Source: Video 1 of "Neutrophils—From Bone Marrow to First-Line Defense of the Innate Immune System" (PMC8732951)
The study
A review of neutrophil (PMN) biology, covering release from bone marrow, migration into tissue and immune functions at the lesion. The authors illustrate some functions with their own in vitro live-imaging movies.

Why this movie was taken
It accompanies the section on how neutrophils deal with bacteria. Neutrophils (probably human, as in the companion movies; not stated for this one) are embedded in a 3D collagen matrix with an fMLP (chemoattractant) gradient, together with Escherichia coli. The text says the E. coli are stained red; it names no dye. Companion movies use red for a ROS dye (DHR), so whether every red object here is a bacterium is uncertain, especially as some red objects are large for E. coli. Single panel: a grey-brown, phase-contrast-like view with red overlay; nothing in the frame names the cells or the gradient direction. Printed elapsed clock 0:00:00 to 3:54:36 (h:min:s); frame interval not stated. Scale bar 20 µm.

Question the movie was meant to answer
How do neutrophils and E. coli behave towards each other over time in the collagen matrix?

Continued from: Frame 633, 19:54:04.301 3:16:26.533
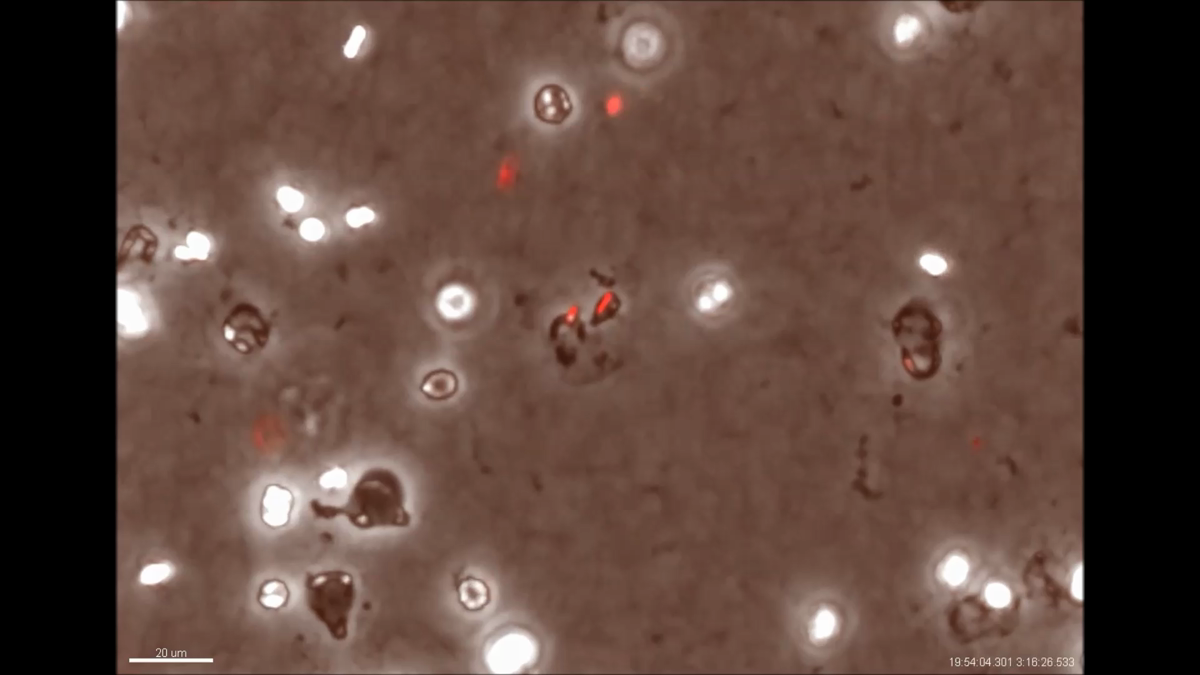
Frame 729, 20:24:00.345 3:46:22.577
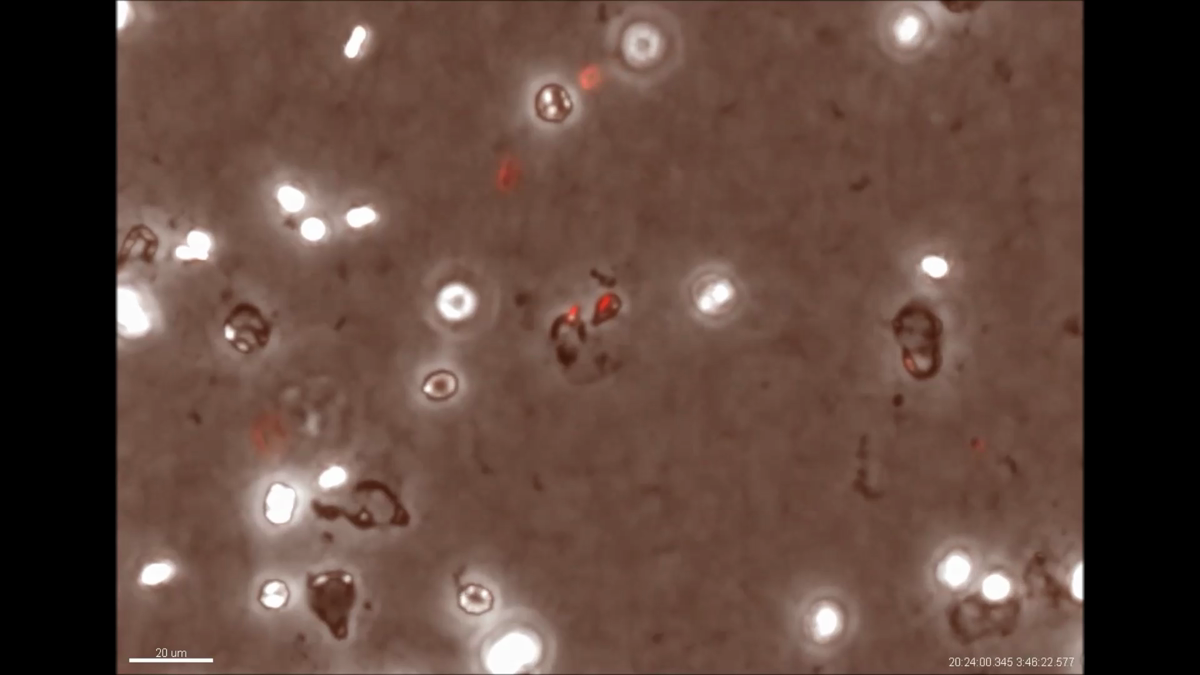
The last large neutrophil, at lower left, now appears to lyse, as its rounding suggested. Between about 3:19:00 and 3:19:35, a single sampling step, its smooth, dark dome loses its halo and empties to a pale interior with a dark, broken rim, while the tail and corners stay stuck in place. A faint shadow of the dome fades over the next several minutes. This fits abrupt membrane failure and leakage of cytoplasm, leaving adherent cytoskeleton and membrane behind. Because this cell carried no visible stained cargo, holding a bacterium was not needed for this ending. The trigger remains unknown.

The triangular corpse and the other remnants do not change. One small round cell tilts and wanders about 4 µm, then returns, more like passive jostling than crawling.

In the lysed central cell both stains persist but weaken, and one rod becomes a broader, dimmer patch within its dark-rimmed lobe. Dye spread, tilting or defocus could explain this; free bodies also fade, so late digestion is unsupported. One free body drifts about 8 µm, then jitters beside a round cell without visible uptake. The dark rods still show no growth.

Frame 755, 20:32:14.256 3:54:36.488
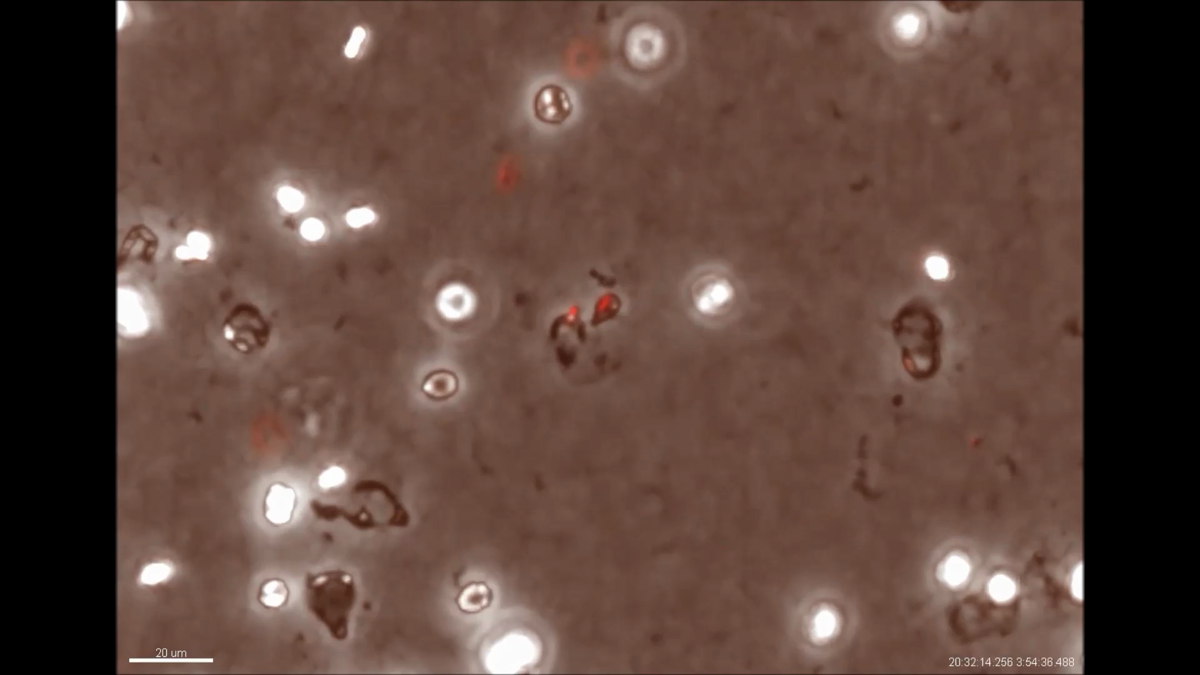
The neutrophils have reached an endpoint: no cell crawls, spreads or newly ruptures over these eight minutes, and the lysed cells, including the lower-left one, keep their outlines. What remains is probably passive motion. Small round cells rock or tilt in place, and a tiny stained body near the right-hand cell jitters by about 1 µm. The free stained body beside a round cell wanders about 5 µm away and blurs, probably leaving the focal plane, so that contact did not lead to uptake.

Both stains persist in the dead central neutrophil, as does the right cell's small stain. Over the whole movie, a few neutrophils bound and probably engulfed stained targets, one abandoned a large target, and most of the active, spread cells later died, leaving some cargo visible. The movie cannot show whether those bacteria were killed, or whether bacteria, light or culture conditions caused the deaths. Neither bacterial outgrowth nor clear chemotaxis was seen.

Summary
Neutrophils polarise actin to crawl, flatten over surfaces and wrap particles. Here, rounded cells began ruffling and crawling within about a minute and moved in differing directions. By 0:05 two flattened neutrophils carried stained cargo as they moved. The central neutrophil covered one stained rod at about 0:03, touched a second by 0:07 and closed a cell margin around it at about 0:12, probably engulfing both. Another spread against a larger ring-like body, then left it by 0:16.

Most spread neutrophils stopped crawling by about 0:40. They paled and contracted, with spiky edges from about 0:55, then mostly darkened and broadened again by about 1:40, so that change was reversible. From about 1:13 they rounded one after another, and many then became pale ghosts or wrinkled remnants within seconds to about a minute, as expected when cortex, adhesion and volume control fail. The central cell lysed at about 2:32, with both stained rods still in place. The last large one, the cell that had abandoned the ring-like body, emptied at about 3:19. Many small, refractile cells stayed largely inert, some probably contaminating erythrocytes. By 3:54 no cell crawled.

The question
The movie answers this partly. Neutrophils contact, bind and carry stained bodies, and probably engulf some: 0:04:51 shows cargo in several cells, and 0:19:04 shows both targets within the central cell's outline. Uptake is selective or incomplete, because the ring-like body is left behind at 0:19:04 and another free body is never engaged. By 2:07:13 neutrophils are failing, and at 3:54:36 stain persists in some remnants.

The stained bodies show no evident swimming, and neither they nor the dark rods multiply; the dark rods keep their places for almost four hours, so they may be dead bacteria or debris. Without confirmed bacterial identity, a membrane marker, a viability dye or a known gradient direction, the movie cannot establish sealed phagosomes, killing or chemotaxis.

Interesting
The spread neutrophils die in a repeated sequence: rounding, swelling or smoothing, then collapse. In seven cells the collapse fits within one sampling step of about 40 s, at scattered times from 2:08 to 3:19, with or without visible cargo. This could be lytic death caused by bacteria, fMLP, light or culture stress, or NETosis in some cells: living E. coli induced NETs within an hour in another study, dead bacteria did not (PMC5423591). In a companion movie with no stained bacteria evident, neutrophils also spread, rounded and took up a second dye, probably for DNA, mostly between about 1:40 and 3:20, so bacteria may not be required, though its stimulus is not stated. I am fairly sure of the sequence, but not of the cause. Bacteria-free and unilluminated controls, with membrane-impermeant DNA dye and caspase, gasdermin or PAD4 inhibitors, would separate these.

The central neutrophil opens a phase-bright space around its second target by about 0:40, which collapses by about 0:55. This could be a spacious phagosome that swells and then loses fluid, though an open cup or thinned cell region is possible. Confidence is moderate; 3D membrane imaging with a fluid-phase tracer and a pH sensor would test it.

Cargo fates differ between cells. The left neutrophil's stain vanished by about 0:36 and the right one's stained area shrank by about a third by 1:10, while a large free body stayed constant, so bleaching does not explain the loss; degradation, quenching, tilting or release could. Both central rods instead outlasted their host's lysis. I am sure of these stain changes, but not of whether bacteria died or survived. Constitutively fluorescent E. coli with viability reporters, followed by recovery and plating, would test whether dying neutrophils release live bacteria.

